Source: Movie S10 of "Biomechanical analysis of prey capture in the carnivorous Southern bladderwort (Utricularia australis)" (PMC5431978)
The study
The authors place single, empty traps of the aquatic plant Utricularia australis, glued to a hollow needle, in small water-filled cuvettes with the small planktonic crustacean Ceriodaphnia dubia, a natural prey. They film encounters at high speed and track the movements of animal and trap.

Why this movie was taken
It is event 10 of 14 recorded events. One trap is seen from the side in greyscale through a stereo microscope, without stain or label. The trap entrance faces left; the trapdoor can be seen through the translucent side walls of the entrance. Trigger hairs sit on the outside of the door, and antennae and bristles around the entrance. A small air bubble is in the upper entrance region inside the trap at the start. The same trap was also used for event 4. Filmed at 10,000 frames per second (0.1 ms per frame; 235 frames, about 23 ms), played at 10 frames per second. No clock or scale bar; the entrance is 0.55 mm high and the animal 0.57 mm long.

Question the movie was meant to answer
How do the animal and the parts of the trap move during the encounter, and with what timing?

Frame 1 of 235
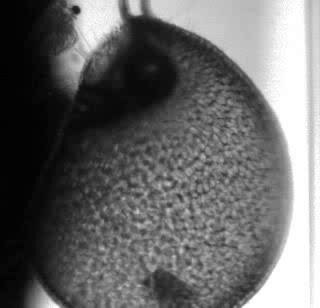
A Utricularia bladder is a suction trap. Known from other work, glands pump water out of the sealed lumen, so the thin, two-cell-layered walls are drawn inward and store elastic energy, while the domed door, resting on a threshold, holds against the higher outside pressure. When an animal disturbs the trigger hairs, the door is thought to buckle inward and swing open, the walls recoil, and water carries the prey inside within milliseconds. The experiment asks how closely the animal's motion follows that of the door and walls.

Here the trap appears set and not yet fired. The Ceriodaphnia, recognisable by its dark compound eye, is still outside, close to the upper entrance. Stiff, straight filaments reach from the mouth of the entrance toward its head. They are probably the trigger hairs, mostly four in this trap type, which protrude from the lower centre of the door (PMC4717191); whether the animal touches one or merely overlaps it in side view is not established. A pale band just inside the entrance probably includes the closed door. Behind it, the air bubble blocks light as a dark body and may serve as a marker of internal flow. The side wall shows its mosaic of cells, but this view looks face-on at the wall, so its inward curvature, and hence the stored suction, is inferred.

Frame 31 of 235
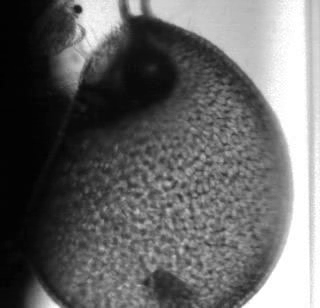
The trap stays set through these 3 ms. The door region, the bubble behind it and the mosaic of wall cells all hold their places, so there is no sign of door buckling, inflow or wall recoil. The door is therefore still resisting the pressure difference.

The active mover is the Ceriodaphnia. A curved, translucent loop gradually bows out from below its head toward the entrance, while its eye shifts only slightly. This is probably a second antenna, the swimming limb, being swung forward by the animal's own muscles, since there is no sign of suction yet.

The filaments rooted at the entrance, probably the trigger hairs, keep their bases in place. As the loop comes up against the nearest of them, that hair leans very slightly toward the upper rim, by only about 0.01 mm, while its neighbour does not move. The antenna is therefore probably nudging a trigger hair directly or through the water it pushes. So far the bend has not been enough to destabilise the door.

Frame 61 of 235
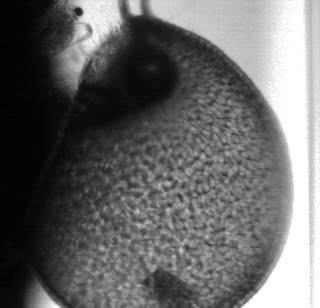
The trap is triggered in this interval. About 4.0 ms into the movie the trigger hairs, hardly disturbed until then, suddenly fold: within roughly half a millisecond the whole group swings toward the upper door hinge, including hairs the animal is not near. From about 4.5 ms they keep sweeping the same way more slowly. In other bladderworts, buckling of the door starts in its lower middle piece, where the hairs are rooted, and makes the hairs converge and flap against the door (PMC4717191). The door has therefore probably begun to buckle while still shut.

The likely cause is the Ceriodaphnia's curved limb, probably a second antenna, which has been leaning ever closer on the nearest hair and continues its slow advance without any jerk. The exact touch cannot be separated from overlap in this side view.

No water is being drawn in yet. The bubble, wall cells and entrance outline hold their places, and the animal's eye drifts only slightly nearer, so the stored elastic energy is still essentially unspent. The hairs thus report the door's first instability well before its opening.

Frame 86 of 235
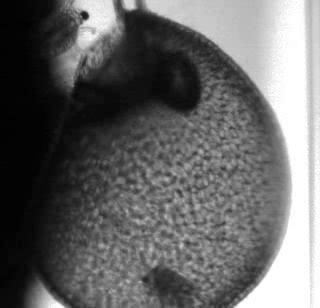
The trap now fires. For about another millisecond and a half the trigger hairs go on folding toward the upper rim until they disappear against the door, as expected if the buckle is spreading. From about 7.2 ms a paler zone clearly grows inward behind the rim, probably the door bulging into the lumen, and from about 7.6 ms the bubble is pushed slowly deeper, although the entrance has not moved and the animal is not yet drawn. The inverted but still closed door is probably displacing water inside.

At about 8.2 to 8.3 ms the change becomes violent, which is the likely moment of opening. The bubble is driven inward and flattened into an oblong body, by the opening door or the entering jet; the door's own edge is not resolved.

The entrance lurches toward the animal and the wall cells shift with it, while the outer wall draws slightly inward. That fits side walls springing outward toward the viewer and a reaction to the inflow, though the trap also moves as a whole. The Ceriodaphnia stays outside but begins to move at the same moment, and its extended limb is drawn out toward the rim first, as the part nearest the opening.

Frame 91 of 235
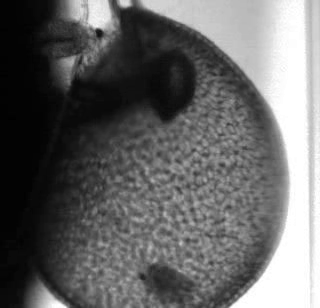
The inflow now takes hold of the prey. The Ceriodaphnia barely moves for the first 0.2 ms, then its eye accelerates to a roughly steady, much faster pace of about 0.6 m/s toward the upper entrance while its body swings round behind it, so it arrives head first. One limb, probably an antenna, is pulled taut into the entrance ahead of the head, while another trails behind it like a streamer. A limb stroke could hardly turn and carry the whole animal this quickly. Water drawn through the opening, pulling hardest on the nearest part, fits better. The head reaches the entrance rim; most of the body is still outside.

The bubble was displaced before the animal's fast run began. It is sheared into a pointed lower corner, then rounds again without going deeper, probably as surface tension opposes an uneven jet. The door's edge remains hidden.

The outer wall keeps drawing in slightly and the trap edges toward the prey, consistent with side-wall recoil plus bodily movement. The dark oval with an eye-like spot deep in the trap may be the event 4 captive. It shifts hardly more than the wall cells beside it, so the jet has not yet clearly reached it.

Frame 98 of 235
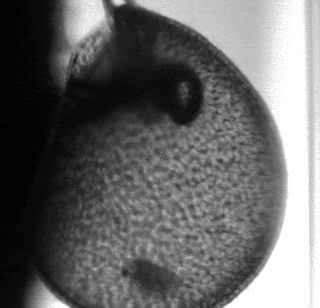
The inflow carries the Ceriodaphnia completely inside. Its eye passes behind the entrance rim about 0.2 ms into this interval, and the last of its body disappears some 0.4 ms later. From the rim to its reappearance beyond the bubble the head averages between 1.5 and 2 m/s, two to three times its pace outside, because the water is fastest where it is squeezed through the opening. The rim is left clear, with no sign of the prey rebounding. The door must be open, though its edge is still hidden, and no trigger hairs project from the entrance, as expected while they lie folded against the door.

The bubble stays almost in place while the head enters, then is driven deeper and narrows in the last 0.2 ms. A dark bulge appears just behind it, probably the prey arriving, so the animal or the water it pushes ahead may be moving the bubble.

Deep in the trap, the presumed earlier captive slides steadily toward the front, farther than the nearby wall shifts. This fits a jet that turns along the back wall and returns below. The outer wall still draws slightly inward and the entrance shifts forward, so recoil probably continues.

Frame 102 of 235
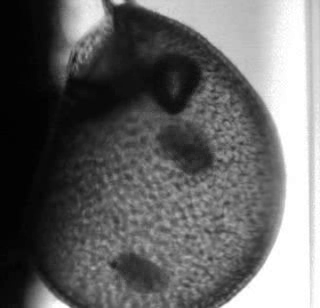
The entering water now throws the Ceriodaphnia past the bubble and into the open lumen. The animal emerges from the dark entrance region, travels obliquely down toward the back wall, and separates from the bubble within about 0.3 ms. Its leading end covers less distance in each of the last steps, so it is already slowing, probably because the jet loses speed as it spreads into the wider lumen. Its eye is not distinct, but the darker leading part fits continued head-first travel.

The bubble is not swept along. Once the prey passes, it springs back slightly toward the roof and entrance, rounds up, then draws out into a teardrop pointing toward the prey. Surface tension pulling against local shear or the prey's wake would explain this.

The presumed earlier captive keeps sliding forward and slightly upward, opposite to the newcomer, which supports a circulating return flow. The outer wall still draws in slightly, so recoil and inflow probably continue, although the door and its closure remain hidden.

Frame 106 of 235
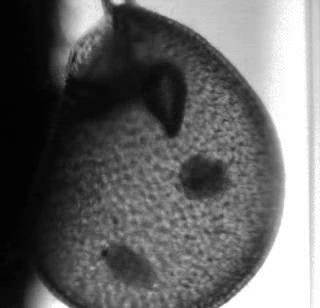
The inflow still carries the Ceriodaphnia toward the back wall, but the animal is losing speed. Its pace falls from roughly 1.2 m/s to about 0.5 m/s within these 0.4 ms, most of the loss coming first, as expected if the jet spreads and drag takes up the animal's momentum. Its rear catches up while its front advances little, so the elongated outline becomes compact and darker. The body is probably tumbling until its long axis points partly along the line of sight; the animal curling up is possible, but less likely this fast.

The bubble moves the other way, back toward the entrance, while its lower tip stretches toward the lumen, blunts and sharpens again. Shear is probably drawing it out against surface tension, with an eddy beside the jet pushing it back. The presumed earlier captive keeps sliding forward and upward, tilting more steeply, so the return circulation persists.

The outer wall draws in only a trace more. Most of the recoil may be spent, although the face-on side walls and the hidden door leave this open.

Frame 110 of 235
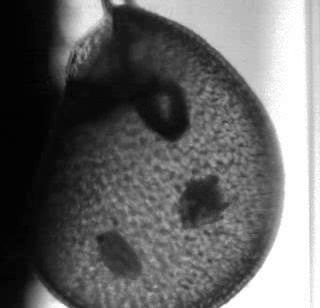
The circulating water now steers the Ceriodaphnia instead of throwing it at the back wall. Its path bends within these 0.4 ms: the drift toward the wall dies out, the animal heads almost straight down, then begins to turn forward, with no visible wall contact. It has lost much of its entry speed, so it probably now rides the vortex formed as the jet turns inside the closed bladder. Its outline becomes angular, with projecting corners that may be antennae or carapace edges, as expected if the body is still rotating; active limb movement cannot be told apart.

The presumed earlier captive keeps moving forward and upward and steepens further, completing the same loop.

The bubble's upper end retracts downward and the bubble shortens, but it keeps a pointed lower corner, so shear is still drawing it out against surface tension. The outer wall and entrance barely move, so this circulation could be sustained largely by fluid inertia. The door remains unresolved, so whether inflow has stopped is unknown.

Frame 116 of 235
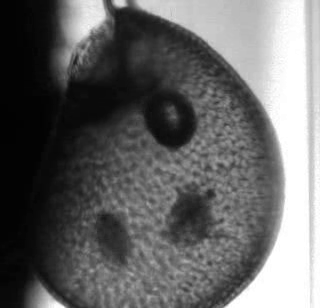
Inflow is probably waning, while inertia keeps the water inside turning. The Ceriodaphnia drifts down and forward in much smaller steps than during entry, so the vortex now carries it slowly away from the back wall. A dark round spot separates from the upper corner of its body, beside a ragged fringe. This may be the compound eye with appendages, brought into profile as the body keeps tumbling, which would leave the head trailing. Its body also looks paler and softer-edged, so it may be leaving the focal plane. The presumed earlier captive rises and steepens, still on the opposite limb of the loop.

Shear keeps the bubble's lower corner pointed for most of this interval. Only in the last 0.2 ms does the corner blunt, leaving a tapered oval still joined to the dark entrance region, as expected if local shear has begun to fall.

The entrance slips slightly back and down, reversing its earlier lurch, perhaps as suction's reaction force fades. In the last 0.2 ms dark specks begin to show along the upper rim. They may be the long-stalked glands that form a band on the outer door near its hinge (PMC4717191), which would be the first hint of the door swinging back, but its edge cannot be seen.

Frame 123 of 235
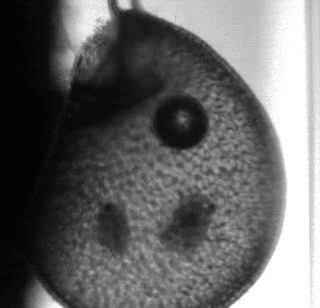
The strong inflow through the entrance has probably ended or nearly so, and the door is probably swinging back. Beaded specks now crowd the upper rim, push outward beyond it and spread downward from the hinge side. Long-stalked glands form a band on the outer face of the door just below its upper hinge (PMC4717191), so this is probably the door's outer surface bulging outward again, hinge first. The trigger hairs lower on the door have not reappeared, so closure is not complete.

The water inside keeps turning on its own inertia. The Ceriodaphnia drifts slowly down and slightly forward. Its dark spot sinks faster than its body and draws in against the outline, so the animal is probably still turning, in the same sense as the vortex. The spot staying with the body supports calling it the compound eye. The presumed earlier captive rises and becomes nearly upright, so the loop continues.

The bubble pulls free of the dark entrance region and relaxes from an oval to an almost perfect circle, showing that surface tension now outweighs the remaining shear, while it drifts toward the back wall. The entrance continues its slip away from the outside water, farther than the outer wall moves, probably as the plant's elastic tissue and mount rebound.

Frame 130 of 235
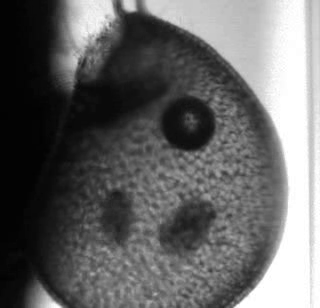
The door is probably swinging shut while leftover circulation turns the prey inside. Over these 0.7 ms the gland-bearing fringe, probably the door's outer face, spreads from the upper rim down to mid-entrance. At the same time the pale band behind the rim narrows and gains a straight, crisp inner margin, close to its appearance before firing, and the patchy zone behind it darkens evenly. A door regaining its outward dome and settling toward its threshold would do all of this together. The trigger hairs, rooted lowest on the door, still do not project, so its lower part has probably not yet snapped back.

The Ceriodaphnia's body hardly travels. Its presumed eye sinks along the outline and the body rounds into a compact oval, so the animal is mainly rotating, in the same sense as before. The presumed earlier captive still climbs steadily, blurring as it probably turns or leaves focus, which shows that the vortex has outlasted the strong inflow.

The bubble stays round and drifts toward the back wall, farther than the nearby wall cells. The entrance keeps slipping back while the outer wall moves only slightly outward, consistent with continued elastic rebound of trap and mount.

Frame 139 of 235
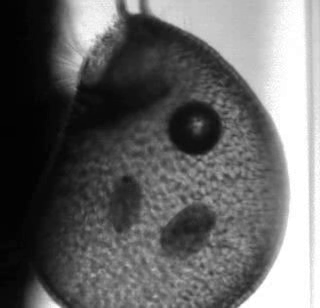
The door snaps back into its domed, closed shape. Between about 13.0 and 13.4 ms the trigger hairs, hidden since the trap fired, spring out of the entrance and unfold into a fan pointing away from it. In other bladderworts, reclosure is an unbuckling of the door with simultaneous unfolding of the hairs (PMC4717191), and here the fan returns in about half a millisecond, much as it had folded before firing. The pale band behind the rim keeps its crisp inner margin and sharpens. The door has therefore very probably reclosed, about 5 ms after opening, though its sealing edge itself is not resolved.

The trapped water keeps circulating more and more gently. The presumed earlier captive traces this best: it still climbs, but now also moves toward the back wall, farther than the wall cells shift, so it is probably rounding the upper part of the loop. Its dark spot sharpens at the leading end, supporting a compound eye.

The Ceriodaphnia sinks hardly more than the wall itself, while its angular outline smooths into a clean oval. Slow rotation probably brings the carapace into profile; an animal withdrawing its appendages would look similar. The round bubble drifts backward and down, partly with the trap, whose entrance continues its elastic rebound.

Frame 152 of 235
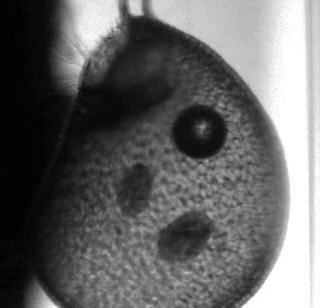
Inertia still carries the water round inside the reclosed trap, and the two captives sample different parts of the loop. The presumed earlier captive keeps climbing and curving toward the back wall, eye leading. Scaled against the newcomer's body length, it travels at roughly 0.1 m/s, less than a tenth of the newcomer's speed through the entrance. At that speed and size, inertia outweighs viscosity, so the swirl should coast for many milliseconds without further inflow. Its outline shortens and broadens, probably because it is turning relative to the viewer.

The Ceriodaphnia creeps down and, relative to the wall cells, forward, as expected lower in the same loop. Its smooth oval regains a corner and pale streaks appear across the body, so slow rotation probably continues; limb or carapace movement cannot be excluded.

The bubble stays round. Its downward shift is mostly shared with the trap's slow elastic rebound, but it also drifts toward the back wall about four times as far as the nearby wall cells, so the swirl still reaches it. The pale band and the outward fan of trigger hairs hold, with no sign of renewed inflow.

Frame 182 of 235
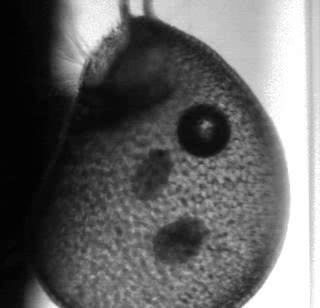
The trapped water's circulation is dying away, and the trap itself passes slowly through the turning point of its rebound. The presumed earlier captive still curves up and toward the back wall, but its eye covers progressively less ground, ending at about half its initial pace or less. That slowing fits momentum lost to drag at the walls and mixing within the bladder, although an animal leaving the fastest part of the loop would slow too. It tilts toward the back wall and a projection appears beside its eye, probably the head or antennae turning into profile.

The Ceriodaphnia sinks slightly and moves forward for about 1.5 ms, then nearly stalls. Its outline still changes subtly, so slow rotation may persist; no distinct swimming stroke is visible.

The entrance creeps about a hundredth of a millimetre past its starting position around 16 to 17 ms and has just begun to come back, so the glued bladder is overshooting like a damped spring. The bubble, still round, drifts slightly toward the back wall past these nearly stationary cells, showing weak residual flow. The pale band and the fan of trigger hairs remain unchanged, consistent with a closed door.

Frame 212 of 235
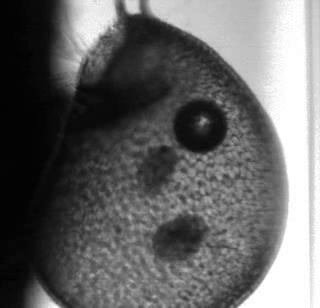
The trap now sways slowly back toward the outside water, while the circulation inside fades to a creep. Its entrance and upper part move gradually forward and slightly up, farther than the lower wall, so the whole bladder is probably tilting on its mount, as a damped elastic body does after rebounding. The bubble stays round and shifts forward and up at a similar slow pace, so most of its motion is probably shared with the trap.

The presumed earlier captive still drifts toward the back wall against this sway, mostly in the first half of the interval, so weak flow or its own momentum remains. Its body shortens and its eye blurs, probably through further turning. The Ceriodaphnia stays nearly fixed relative to the wall cells, with no clear swimming stroke.

The pale band and the outward fan of trigger hairs persist, giving no sign of a second firing. Pumping that resets the trap takes far longer than these 3 ms, about 15 to 30 min in the related U. vulgaris (PMC4717191).

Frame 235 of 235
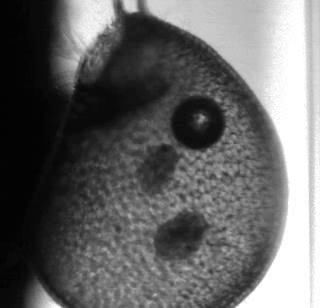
The captured animals have nearly come to rest while the trap finishes settling, so the capture is mechanically almost over. The entrance and upper part still tilt slightly forward and up, while the lower outer wall barely moves, as expected of the damped sway of a bladder on its mount.

The bubble stays round and shifts the same way, but somewhat farther than the neighbouring wall cells, mainly upward. Buoyancy or faint residual flow probably adds to the trap's own motion.

The Ceriodaphnia has stopped sinking: it rises only with the trap, but creeps slightly toward the back wall, with its corner growing sharper. The presumed earlier captive also edges backward, its eye still leading. Weak circulation and slow rotation would explain both, and neither makes a clear swimming stroke, although 2.3 ms may be too short to show one.

The pale band and fanned trigger hairs remain, consistent with a closed door. From the folding of the hairs to complete engulfment took about 5.5 ms, of which only the last 1.4 ms or so followed the probable opening; the swirl and sway outlasted it severalfold. The sealing edge of the door was never resolved.

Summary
The bladder is a suction trap: known from other work, pumped-out water leaves its walls elastically loaded against a closed door. Here the Ceriodaphnia hovered at the upper entrance and swung a limb, probably a second antenna, against the trap's trigger hairs. At about 4.0 ms the hairs suddenly folded toward the hinge, probably as the door began to buckle. From 7.2 ms the door clearly bulged inward and from 7.6 ms slowly pushed the bubble, while trap and prey stayed still. At about 8.2 to 8.3 ms it probably opened: the bubble shot inward and the entrance lurched toward the prey. Inflow ran the animal in fast from about 8.7 ms, head first, at between 1.5 and 2 m/s through the entrance, and had engulfed it by 9.6 ms. By 10.9 ms the jet had bent into a vortex, carrying the newcomer down while the presumed earlier captive climbed on the opposite side. The door began to return at about 11.5 ms and the trigger hairs unfolded at 13.0 to 13.4 ms, marking reclosure. The bubble rounded up, the trap rebounded and swayed, and the swirl decayed until 23.4 ms. Wall recoil is inferred, and resetting was not seen.

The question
The movie answers the question largely. The animal is clear: nearly still until frame 83, running from frame 88, its head at the rim in frame 91, its eye inside by frame 93 and its whole body by frame 97, then slowing and turning (frames 98–116). Bodily trap movement is also clear: forward by about frame 104, largely back by frame 139. The door is timed through the hairs and glands it carries: hairs fold in frames 41–46, the door bulges in frames 73–82, opens at about frame 83, starts back at the hinge in frames 115–118, and the hairs unfold in frames 131–135. Its sealing edge is never resolved, and touch on a hair cannot be told from overlap, although the nearest hair leans slightly as the limb reaches it. The side walls face the viewer. Much of the outer wall's early inward shift was whole-trap movement, but around frame 182, with the entrance back at its starting place, the upper back wall still lies a few hundredths of a millimetre inside its frame 1 position, which supports recoil.

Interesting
First, the trap waited about 4 ms between the folding of the hairs and the probable opening, yet engulfed the prey within about 1.4 ms of opening. Buckling was probably the slow step, because the door must invert before pressure can swing it open. I am confident of the delay, less so that the hairs report only the door and not the limb sweeping them along. Filming the door from the front while a fine thread touches a hair would separate these.

Second, the jet turns before the prey visibly strikes the back wall, and both animals ride one loop. Looping of prey away from the entrance is known in other bladderworts and has been proposed to help retain it (PMC4717191). I am confident of the shared loop, less so of any benefit. Particle tracking with beads or dead prey, in traps of different shape, would separate flow from swimming.

Third, the entrance lunges toward the prey by roughly a quarter of a body length, then swings back slightly past its start. This is probably reaction to the inflow plus wall deformation, and the glued mount may exaggerate it. The movement is certain, its cause moderately so. Traps on natural stalks and on stiffer mounts, filmed from two sides, would test it.

